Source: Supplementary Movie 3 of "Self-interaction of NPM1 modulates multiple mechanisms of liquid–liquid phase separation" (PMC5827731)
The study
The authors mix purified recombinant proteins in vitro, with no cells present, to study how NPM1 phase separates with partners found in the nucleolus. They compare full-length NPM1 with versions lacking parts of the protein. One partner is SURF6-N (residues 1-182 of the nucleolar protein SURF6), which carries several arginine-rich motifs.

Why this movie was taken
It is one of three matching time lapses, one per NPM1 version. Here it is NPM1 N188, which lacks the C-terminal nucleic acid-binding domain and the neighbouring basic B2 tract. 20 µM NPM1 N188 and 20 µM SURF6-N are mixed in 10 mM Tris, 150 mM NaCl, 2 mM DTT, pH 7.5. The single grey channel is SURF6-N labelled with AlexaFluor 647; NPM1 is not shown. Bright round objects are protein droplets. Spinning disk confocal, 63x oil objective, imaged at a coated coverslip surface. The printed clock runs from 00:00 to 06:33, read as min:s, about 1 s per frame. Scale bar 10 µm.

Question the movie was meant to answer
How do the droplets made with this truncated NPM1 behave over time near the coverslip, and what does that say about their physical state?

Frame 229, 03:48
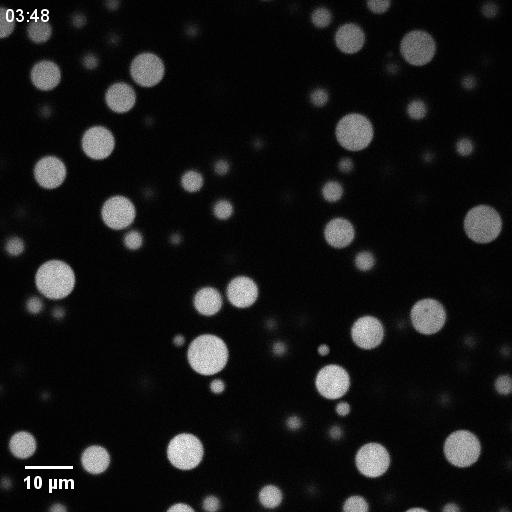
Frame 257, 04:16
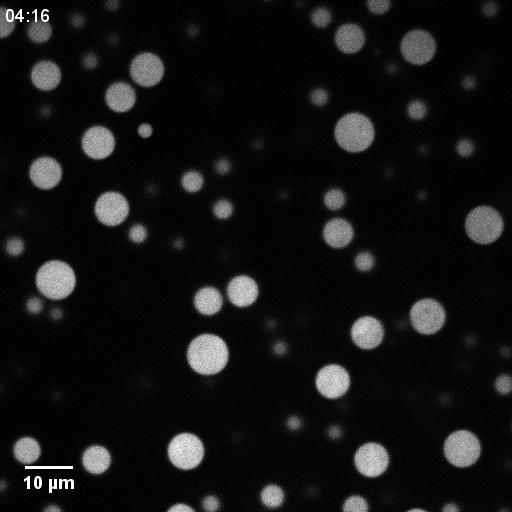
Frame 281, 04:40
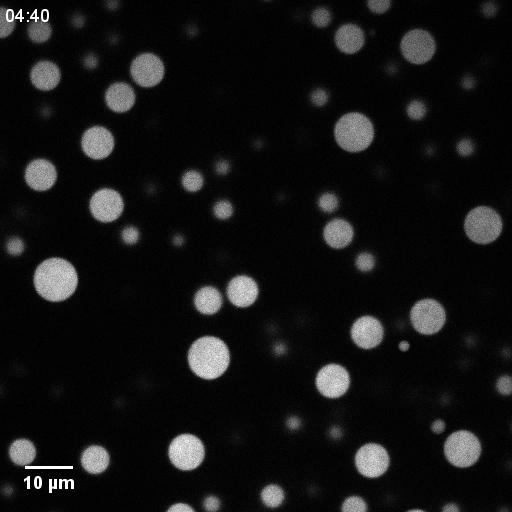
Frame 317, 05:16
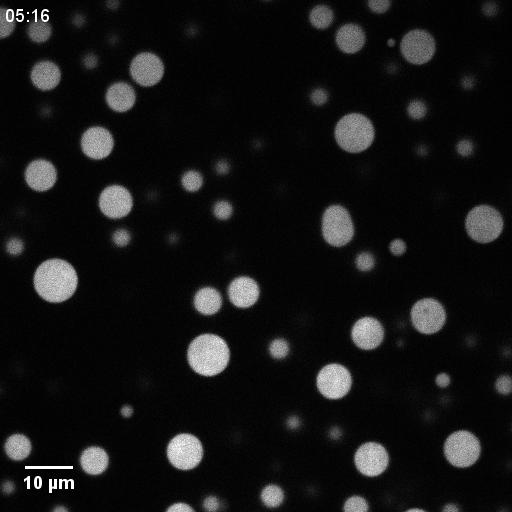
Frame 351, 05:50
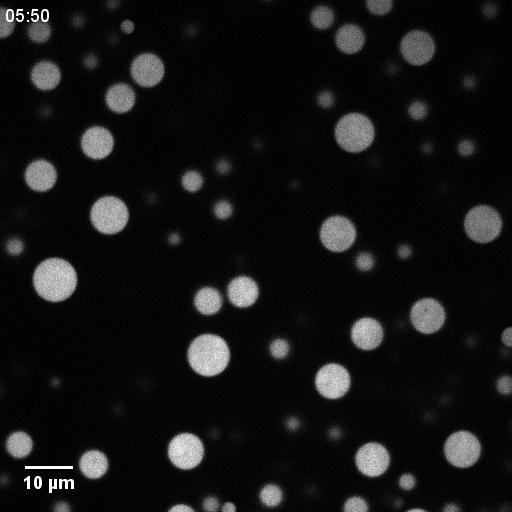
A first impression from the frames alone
A newly fused droplet drifts for about 40 s, then stops and stays put for two minutes. The upper parent was nearly still until 03:47. After fusion, the merged droplet lies between the parents and moves sideways by about 1.8–2 µm between 03:48 and 04:29. From 04:29 to 06:33 its position is constant to about 0.1–0.2 µm in every sampled frame. Fusion therefore seems to have broken the parent's hold on the coverslip, and the larger droplet was later recaptured. This appears to show free motion turning into arrest within one droplet, which the notes do not report. Recapture might reflect a sticky spot on the coating, or thinning of the liquid film under the droplet until it wets the surface (inference).

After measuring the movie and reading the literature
A merged droplet wanders, then sticks again
In a test-tube model of the nucleolus, one protein droplet that had been held in place on the glass moved off when it merged with a neighbour, wandered about 2 µm in 40 seconds, then stuck at a new place; the cause of the sticking was not seen.

What was not tested comes first. The movie has no view of the contact between droplet and glass, there is one slide per NPM1 version, and only one droplet was released at a fusion. The cause of its release and recapture is therefore inferred.

The motion itself is real. Two neighbouring droplets merge between frames 228 and 229. The upper one had been still since frame 1; the lower one came loose at frame 181 without a fusion. The merged droplet wanders with D = 0.0058 µm²/s, about a tenth of the free-water value, plausible close to a wall (inference). One axis stops at about frame 270; the other creeps 0.24 µm further until about frame 290; then the centre stays within 0.04 µm SD to the end. Free walks never look this still, and no other mobile droplet stopped then, although three of four slowed somewhat. A step fits better than gradual slowing, but only modestly.

Such switching is not special to this droplet. In Movie 3, three droplets let go with no area jump, and in Movie 2 two clearly stop. Local sticky spots on the coating explain this most simply.

Nor does fusion usually free a held droplet. Eleven area-jump events hit a still droplet in Movie 3; eight have a visible partner. In seven of those eight, on five of six droplets, the merged droplet returned to within 0.12 µm of its former centre. At frame 317 the centre jumped 1.47 µm and was 0.2 µm away two frames later. The anchor is thus small and outlived fusion in these cases. The target is the exception, with the largest area gain and an offset of 2.86 µm. It is reasonable, but untested, that its contact was carried off the anchor; release by chance at that moment is also possible.

In WT Movie 1, seven of eight visible-partner events left a shift of 0.27 µm or more and one returned. WT droplets are often larger and non-round, so this cannot be credited to the protein. Movie 2 had no qualifying fusion.

The source passages, Fig. 3 and Supplementary Fig. 6 do not report this. The nearest paper opened shows mobile condensates on Pluronic glass and arrest at engineered anchors. What remains as new is spontaneous switching in one droplet and recentring after fusion: a new case of a known kind, telling more about the coating than about NPM1.

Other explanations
1. Free diffusion with a lucky still period: excluded by simulation. About 0%.
2. Stage drift, focus change or frozen frames: drift small, no repeated frames, no other mobile droplet stopped. Under 2%.
3. Gradual wetting or film thinning as the main cause: for it, the 11 s y-creep and only a modest preference for a step; against it, the abrupt x stop. About 18%; it can also coexist with a sticky spot.
4. Flow or directed drift: for it, mean step -0.047 ± 0.020 and +0.019 ± 0.013 µm/s, weakly non-zero; against it, other mobile droplets take different paths. About 5%.
5. Capture by a neighbouring droplet: none touches it at arrest. About 2%.

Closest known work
Nearest: PMC11145189 (opened, passages). On Pluronic F127 glass, polySUMO/polySIM condensates move and rotate freely; deliberate biotin-NeutrAvidin anchor points arrest them while they stay nearly spherical. Same: mobile and anchored states, sparse anchors. Left as new: spontaneous capture and release within one droplet, and recentring on an anchor after fusion.
PMC12262706 (opened, passages): engineered tethers suppress whole-droplet Brownian motion of FUS condensates; no switching in the passages read.
PMC6265330 (opened, passages): NPM1-SURF6-N wetting of SigmaCote and Pluronic surfaces depends on composition; no mobility tracking in the passages read.

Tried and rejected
Drift, duplicate frames, synchronous arrest: rejected. Exponential slowing: slightly worse than a step, not excluded. Fusion as the usual cause of release: rejected (7 of 8 kept the anchor; 3 releases without an area jump). The first event count, 10 of 11, was narrowed to 7 of 8 after a by-eye check removed three events without a visible partner. Threshold-only tracking joined touching droplets, so watershed tracks were used. In WT, events at frames 121 and 144 have no visible partner and were left out.

